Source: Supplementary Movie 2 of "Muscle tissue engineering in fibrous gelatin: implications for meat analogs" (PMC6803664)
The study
The authors spin edible gelatin into microfibres (immersion rotary jet spinning), culture bovine aortic smooth muscle cells or rabbit skeletal muscle myoblasts with the fibres, and compare the resulting cultures with meat products.

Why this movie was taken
It belongs to the cell attachment experiments, in which primary rabbit skeletal muscle myoblasts (not genetically modified) were cultured with short gelatin fibres, average length about 20 µm, made by blending spun scaffolds. Standard adherent tissue culture polystyrene plates were used. The images look like transmitted light (probably phase contrast) with no fluorescent marker, so colour does not report any molecule. Single panel. The caption gives only the movie number; the cell type and fibre length come from the text citing it. The day of culture, frame interval, scale, and whether it is a time-lapse or a live recording of one or several fields are not stated, and no clock or scale bar is visible in the frames supplied.

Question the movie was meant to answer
How do the myoblasts look, and how are they arranged, when cultured with short gelatin fibres?

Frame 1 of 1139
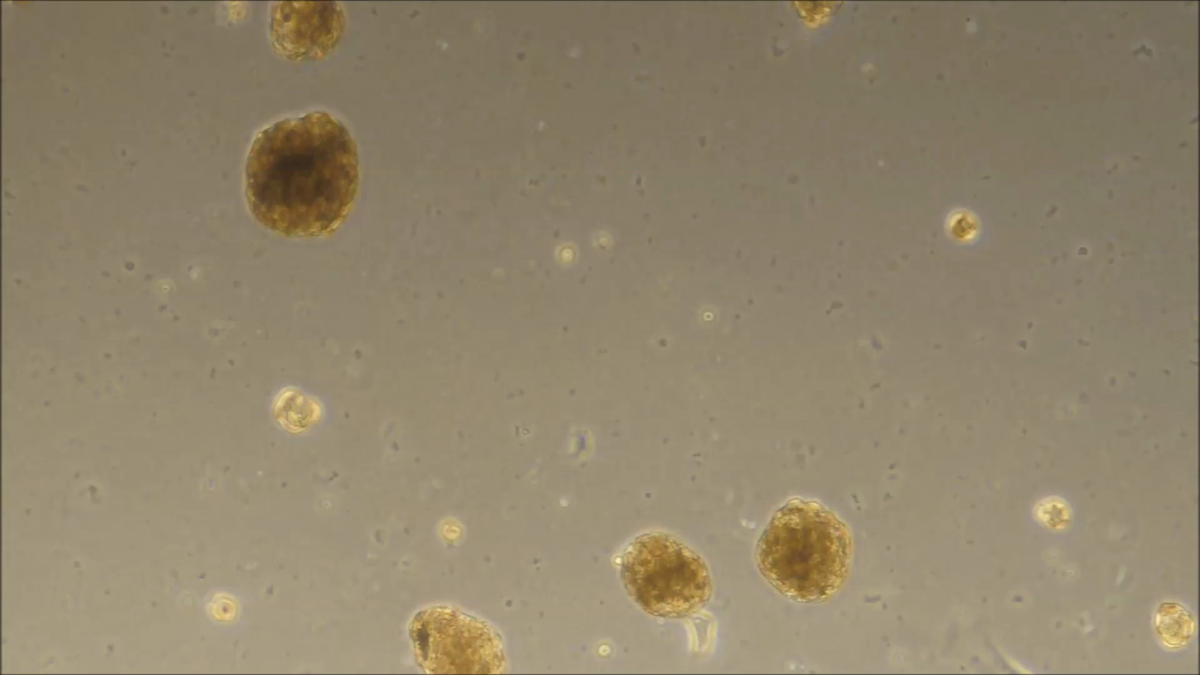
Primary rabbit myoblasts are anchorage-dependent muscle precursors: on culture plastic they normally bind adsorbed matrix proteins through integrins, flatten into spindles, divide, and later align and fuse into myotubes. Gelatin, being denatured collagen, exposes RGD sequences that integrins can also bind, so short fibres of about 20 µm, roughly the size of a rounded cell, offer a competing substrate small enough for cells to gather and pull together. The experiment asks which arrangement wins: cells spread on the plate, or cells bundled with fibres.

Here the myoblasts are mostly in compact, rounded aggregates with knobbly edges where individual cells bulge out; the largest is dark at its centre because light crosses many layers of cells and perhaps gelatin. Smaller clumps and single round, bright-edged bodies, probably unspread cells, lie between them, and no spindle-shaped cells are evident on the plastic even though it is adherent. Cell–cell adhesion, probably through cadherins, and actomyosin tension would round up such clusters. One aggregate carries pale strands at its margin that may be gelatin fibre, but fibres inside the aggregates cannot be resolved, so their role as a core is a guess. One frame cannot show whether the aggregates are anchored or floating, nor whether the cells are viable.

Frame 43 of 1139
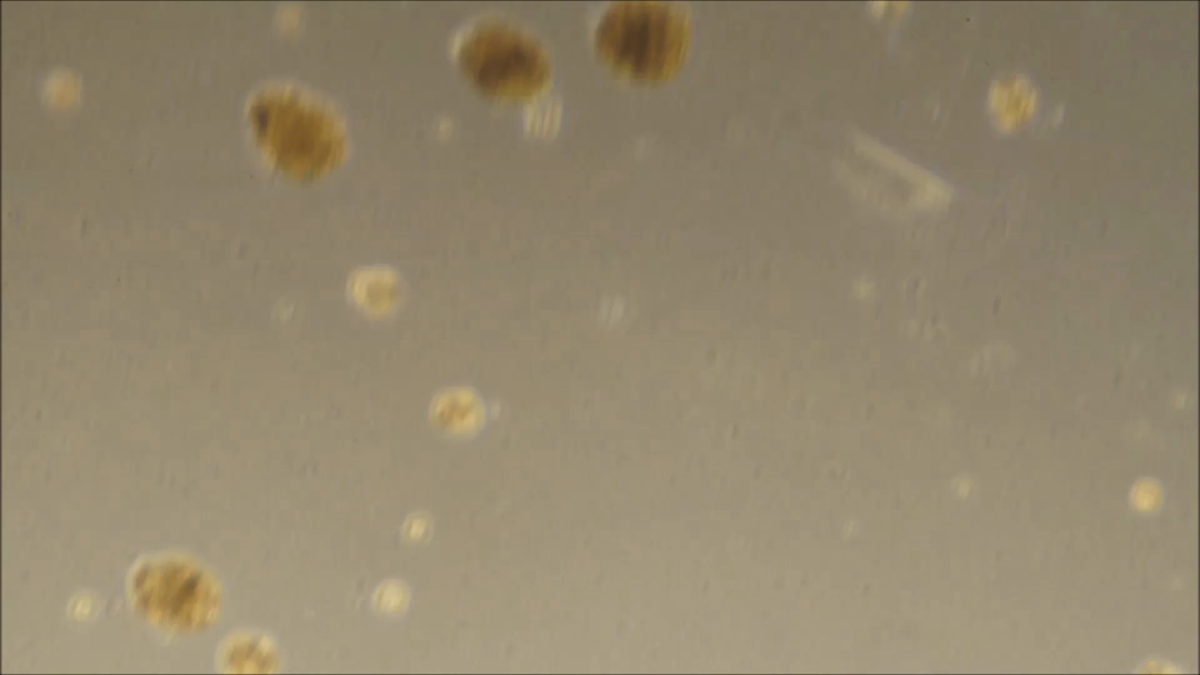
The myoblasts did not visibly change their organisation: aggregates and single cells stay still and keep their shape while the view is fixed. The view then moves to a neighbouring part of the same culture, so newly visible clumps are not newly formed. This looks like a live survey, too brief to expect spreading or fusion.

The move says little about anchorage. Three aggregates and the small round bodies around them keep nearly the same spacing as they cross the field, so they are not drifting freely past one another, but cells carried along with the medium would look similar. The pale strands cross with their aggregate for the same reason, so the move does not show that cells grip them. They run as two near-parallel bright edges, which could be a gelatin fibre or the margins of a flattened cell lying beside the aggregate.

A separate pale, angled strand has no round cells on it, but a thin granular area borders it along one side. It may be bare gelatin, or the bright edge of a cell spread on the plastic. Blur during the move hides fine protrusions.

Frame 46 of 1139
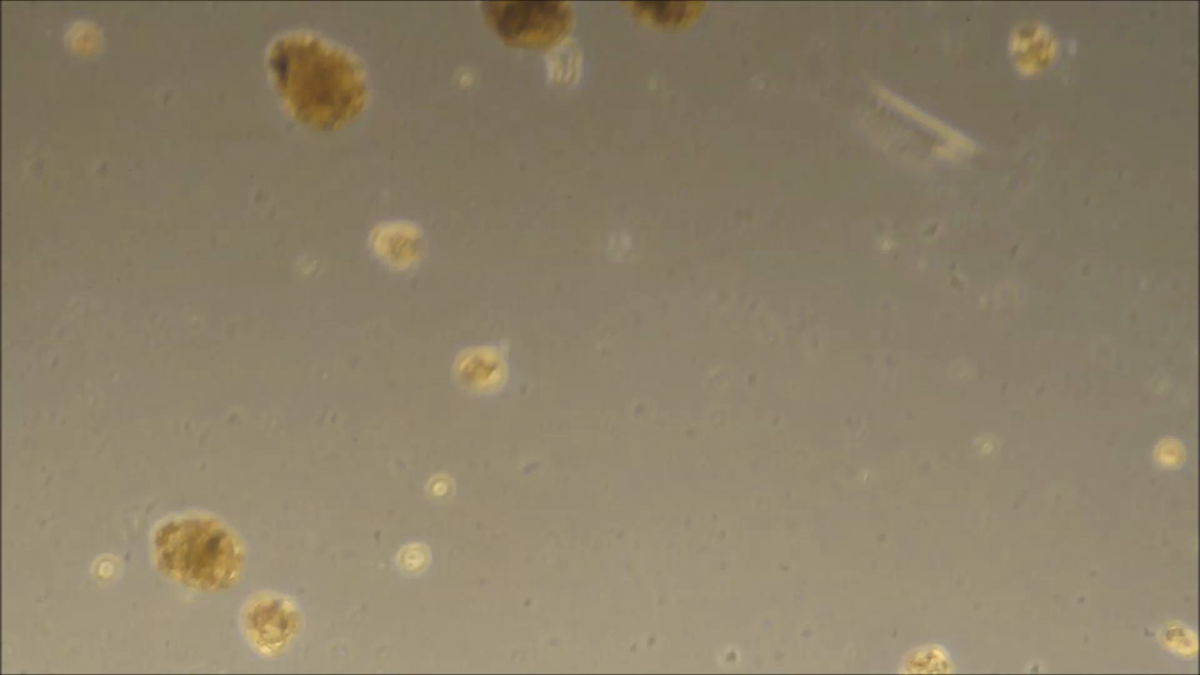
The myoblasts keep the same rounded, clustered organisation, but this brief move cannot show whether they rest on the plate. Aggregates, small clusters and single cells of very different sizes all move sideways by similar amounts, which the dish, the medium and settled cells would share over so short a time. Their small differences in vertical travel mostly follow position in the image, so they probably come from camera readout during the move. A few faint, out-of-focus specks travel a different distance from their cellular neighbours, so they are probably loose material and show that the medium is moving relative to the plate. Whether the aggregates also give way to that flow is not yet clear.

With less blur, single cells show smooth, bright rims and no visible lamellipodia or tapered ends, so they have not spread on the adherent plastic. The bright rims fit rounded, intact cells but do not prove viability. The straight strand carries no round cells, but a faint, thin patch lies along one side of it, so it may be the bright edge of a flattened myoblast rather than a bare gelatin fibre.

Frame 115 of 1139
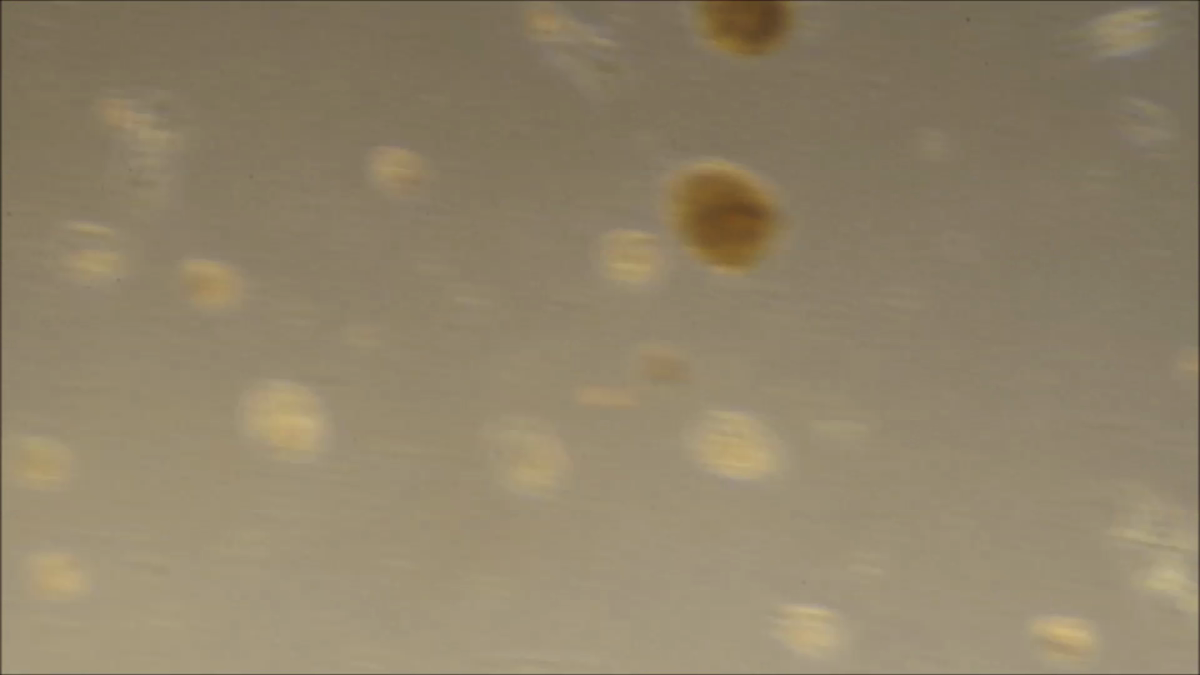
The moving medium now separates two kinds of myoblast: flat ones that hold to the plate and rounded or bundled ones that give way. When the view first paused, several aggregates and small clusters rocked by up to about a quarter of their width. The pale strands and the straight strand stayed fixed, and one aggregate slid back and forth across the tops of its strands. The strands are therefore held by the plastic, not carried by the aggregate. The straight one also sharpened into the bright edge of a broad, thin, granular body, which fits a spread cell better than a bare fibre, though gelatin stuck to the plate remains possible.

At the second pause, a patch of thin, pale, tapered bodies with granular interiors lay flat and motionless, as did a smaller angular body. Rounded cells and an aggregate around them shifted together, the nearest round cell moving about half its own width toward the patch. That drift is passive and too fast for crawling. The flat bodies are probably myoblasts gripping through integrins and partly aligned with each other.

The survey then moved on to a dense, dark aggregate among paler bodies, where motion blur hides cell edges and fibres.

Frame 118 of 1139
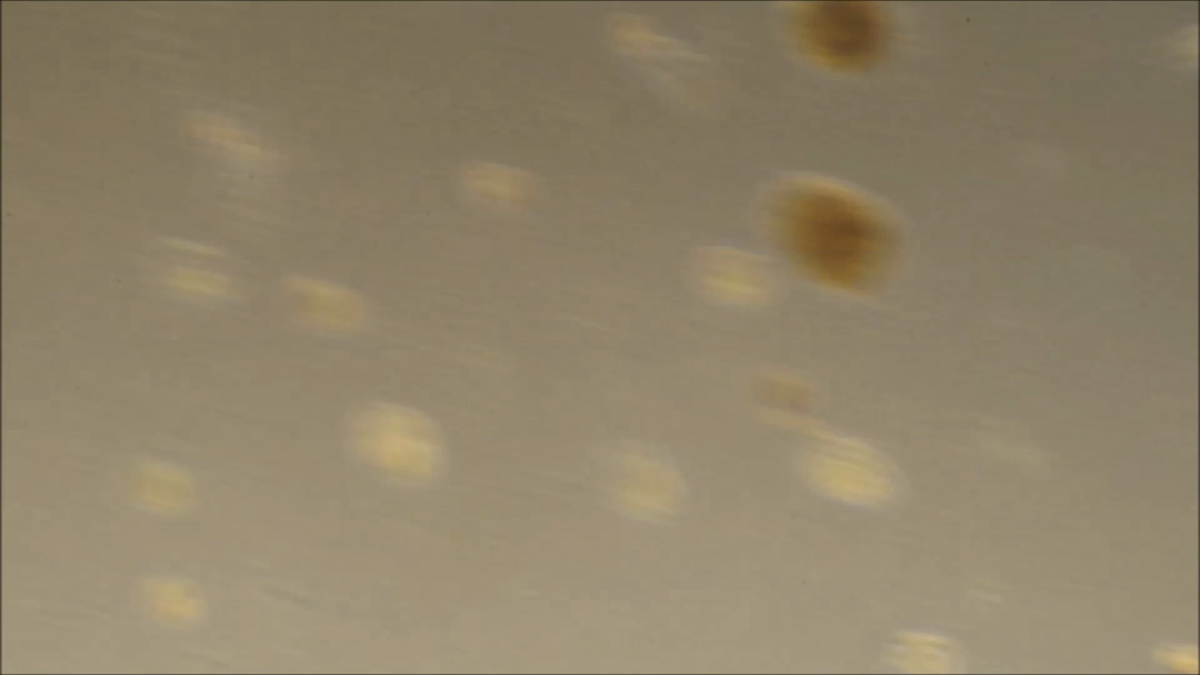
The myoblasts did not visibly reorganise. The survey simply moved across the same field, and both dense, dark aggregates and the paler bodies kept nearly the same spacing as they shifted together. This does not show that they are settled or anchored: over a few blurred frames the medium and everything in it would travel with the plate. The rocking seen in the previous fields makes that caution necessary, because rounded clusters there gave way to the flow whereas flat bodies did not.

One small, faint body behaves differently: it travels about one and a half times as far as its neighbours, passing a small clump to end up overlapping the edge of a pale body. It is therefore not fixed to the plate or to those cells, and is probably a loose cell, gelatin fragment or debris drifting in the medium. Its elongated shape follows the direction of motion, so blur may make it look like a fibre. The overlap should not be read as capture, because binding would require the two to stay together afterwards.

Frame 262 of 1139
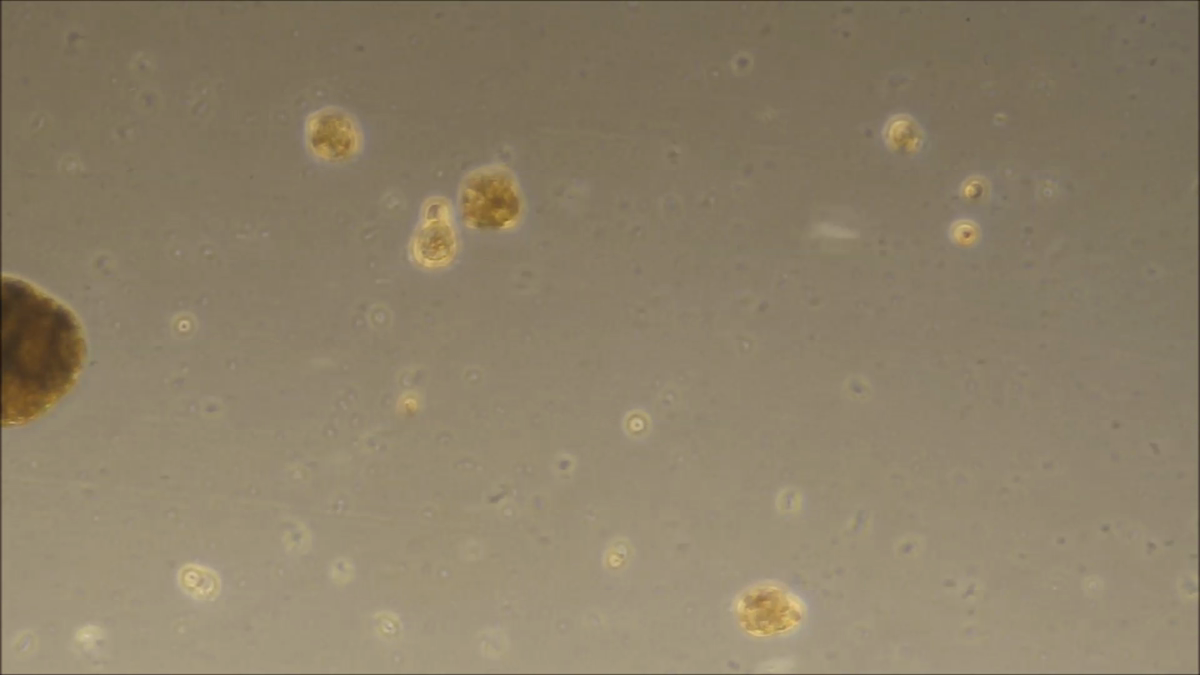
Some myoblasts have gripped and spread on the plate, while neighbours remain bundled and loosely held. When the survey paused on the field previously blurred, about half a dozen pale bodies resolved into flat, angular, triangular or elongated cells, some with thin processes, close to the two dense aggregates. Their outlines sharpened as the focus changed, so this is not live spreading. Integrin adhesion and actin-based protrusion probably hold them out, whereas cell–cell adhesion and tension keep the aggregates compact. Some parallel edges could still be gelatin.

The medium sloshing after each move tests their grip. The spread cells stayed in place while both dense aggregates swung to and fro by up to about a third of their width, the swing shrinking over roughly 33 frames a cycle. A dark round cell swung in step, and a small loose body swept several aggregate widths past the cells and back, so the pale cell it had overlapped did not capture it. In the next field a wedge-shaped spread cell again held still while rounded bodies drifted.

The last field holds rounded aggregates, single round cells and a pale strand that drifts with the medium, probably a suspended gelatin fragment. Spreading is not evident there, though thin cells outside the focal plane could be missed.

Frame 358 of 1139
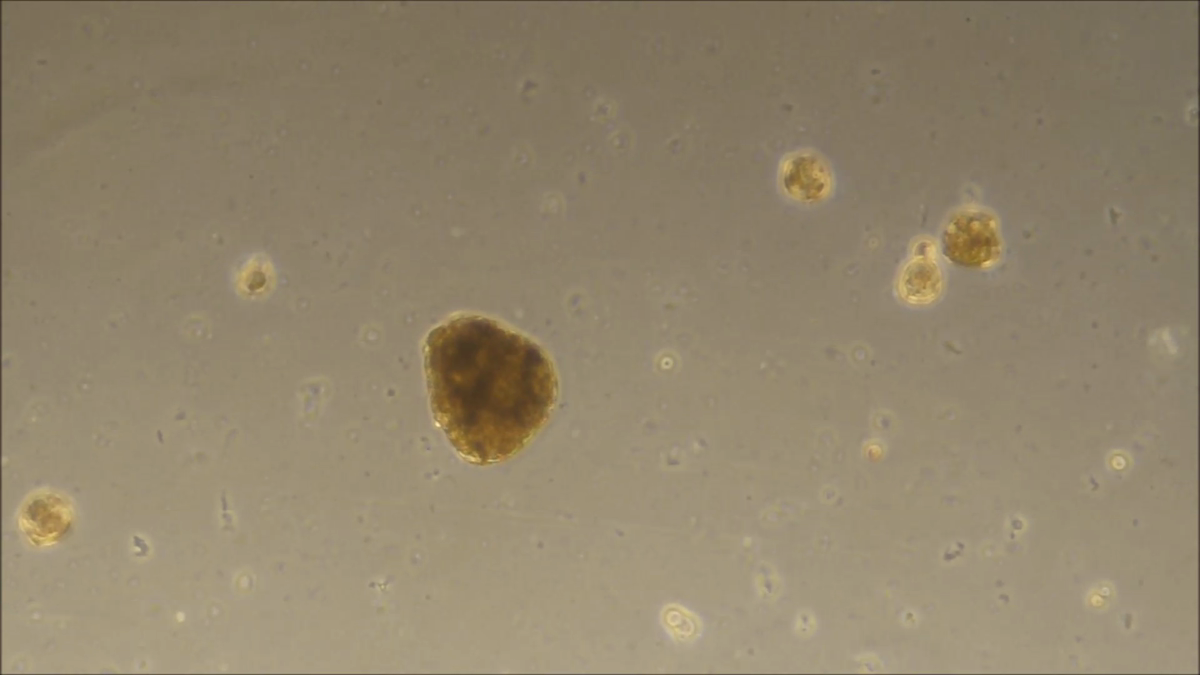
Most myoblast aggregates here are held together more firmly than they are held to the plate. After the view shifted to bring in the whole large aggregate, it swung back and forth against a nearby bright-rimmed single cell by up to about a third of its width to each side. The swing shrank over about 32 frames a cycle and had almost died out before the end. Several smaller aggregates swung in step, the pear-shaped pair about half as far, and small single bodies least or not at all. The medium, sloshing after the plate was moved, probably pushed these bodies. A shared rhythm, and the larger movement of larger bodies that reach further into the flow, favour that over each aggregate rocking on its own elastic tether. Crawling is far slower.

The large aggregate returned to the same place each time. Reversing flow could do that, as could a small contact patch or slack tether.

It kept its shape and shed no visible cells, consistent with strong cell–cell or cell–gelatin bonds. No fibres project from its compact margin, so a gelatin core remains unproven. A pale fragment, possibly gelatin, swung farther, so it is probably suspended.

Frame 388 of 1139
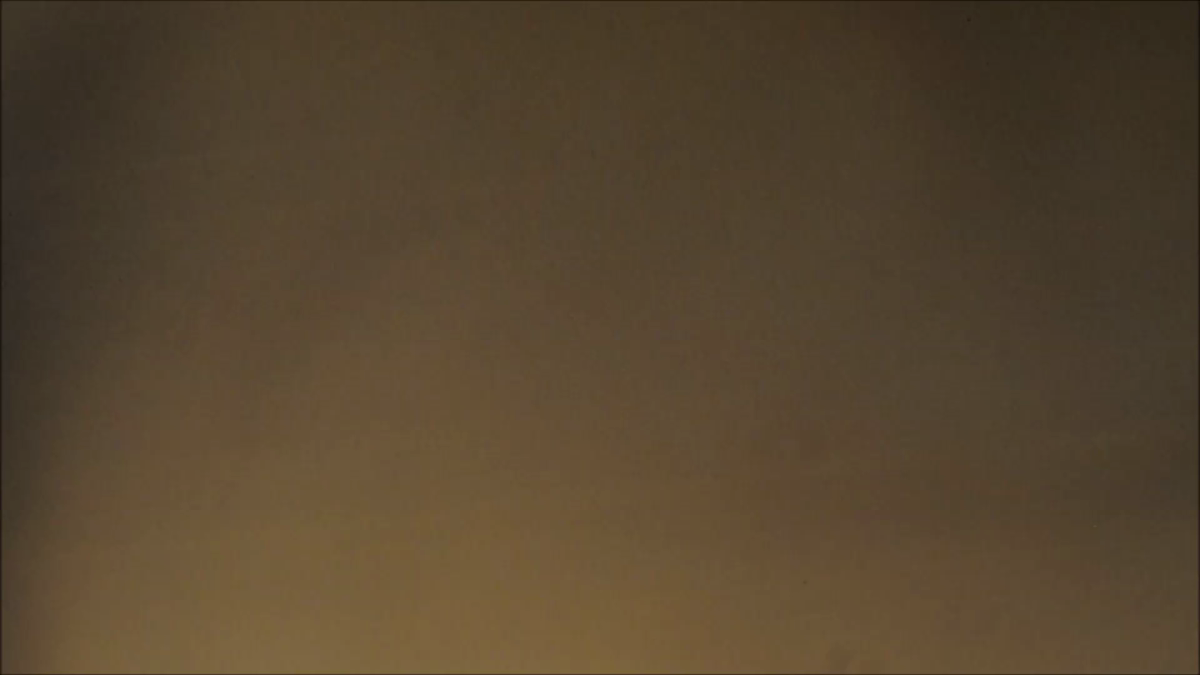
The myoblasts cannot be followed over this interval: every aggregate and single cell vanishes within a few frames, the view goes completely dark for about twenty frames, then recovers only to a dim, uneven glow with no recognisable cell or fibre. Detachment, death or gelatin dissolving would not remove everything at once and darken the background too, so the light path was probably interrupted, perhaps while the plate was moved to another well or the objective changed.

This says nothing new about adhesion. The large aggregate had almost stopped swaying before the light went, so its rest position was seen, but whether flow, weight or a small attachment set that position stays open. The dark period also breaks continuity: cells seen next may belong to another field, well or magnification, and differences in their size, number or spreading should not be read as growth or as a response over time. If the plate was moved, the medium will have been stirred again, so weakly held aggregates may sway afterwards without any activity of their own.

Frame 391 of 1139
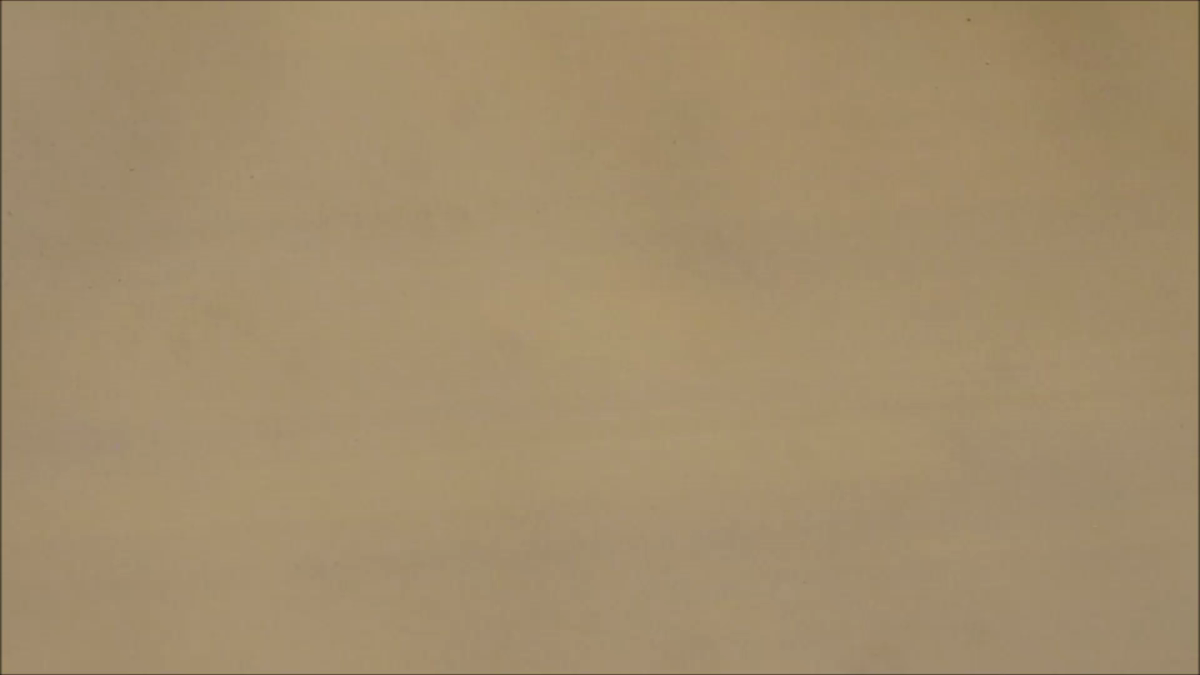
The myoblasts still cannot be seen, so nothing can be said about their attachment or clustering over this interval. Light has returned across the whole field within three frames, far too fast and too uniformly for any change in the cells or gelatin. This supports the earlier reading that the light path was interrupted.

The evenly lit field should not be taken as bare plastic or as a culture that has lost its cells. The dense aggregates seen before blocked enough light to cast shadows even when somewhat out of focus, yet only faint, broad smudges remain here, with no cell rim or fibre edge. The focus is probably far from the cell layer, or the view is moving quickly, although a sparsely populated area is also possible. The few tiny sharp specks are probably dirt in the optics, since one keeps the same place in both frames, and should not be counted as cells.

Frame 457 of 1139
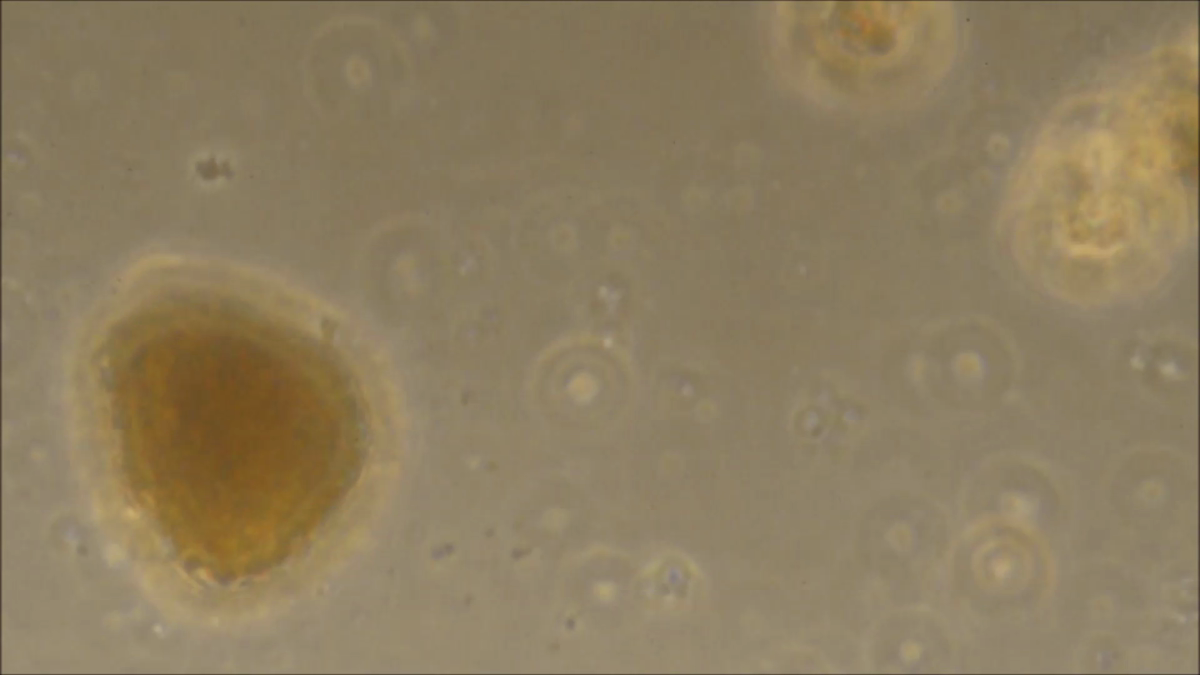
Myoblast aggregates here hold their place while loose material is carried back and forth. The lone cluster, the close pair of smaller bodies, the large aggregate and the nearby single bodies have the same layout as before the interruption, about twice as large. The objective was therefore changed, and the aggregates have not grown. The large aggregate that swayed earlier now keeps its spacing from the ring-haloed bodies to within a few per cent of its width once the survey pauses. Over the same time a dark speck swings past it by about a third of its width and partly back. The flow may simply be gentler near the plate than it was before, so this does not show firmer anchorage, and weight and integrin grip remain alternatives.

The drifting clumps are sharper than the haloed bodies, so the focus probably lies above the plate; the haloed bodies may be rounded single cells below it, and flattened cells could be missed. The clumps could be cell debris or gelatin.

The two smaller aggregates appear to touch and shift together, with granular cores and paler rims. Cadherin contacts may join them, but defocus could close a gap, and no merging is visible. A core could be gelatin, dead cells or simply thickness.

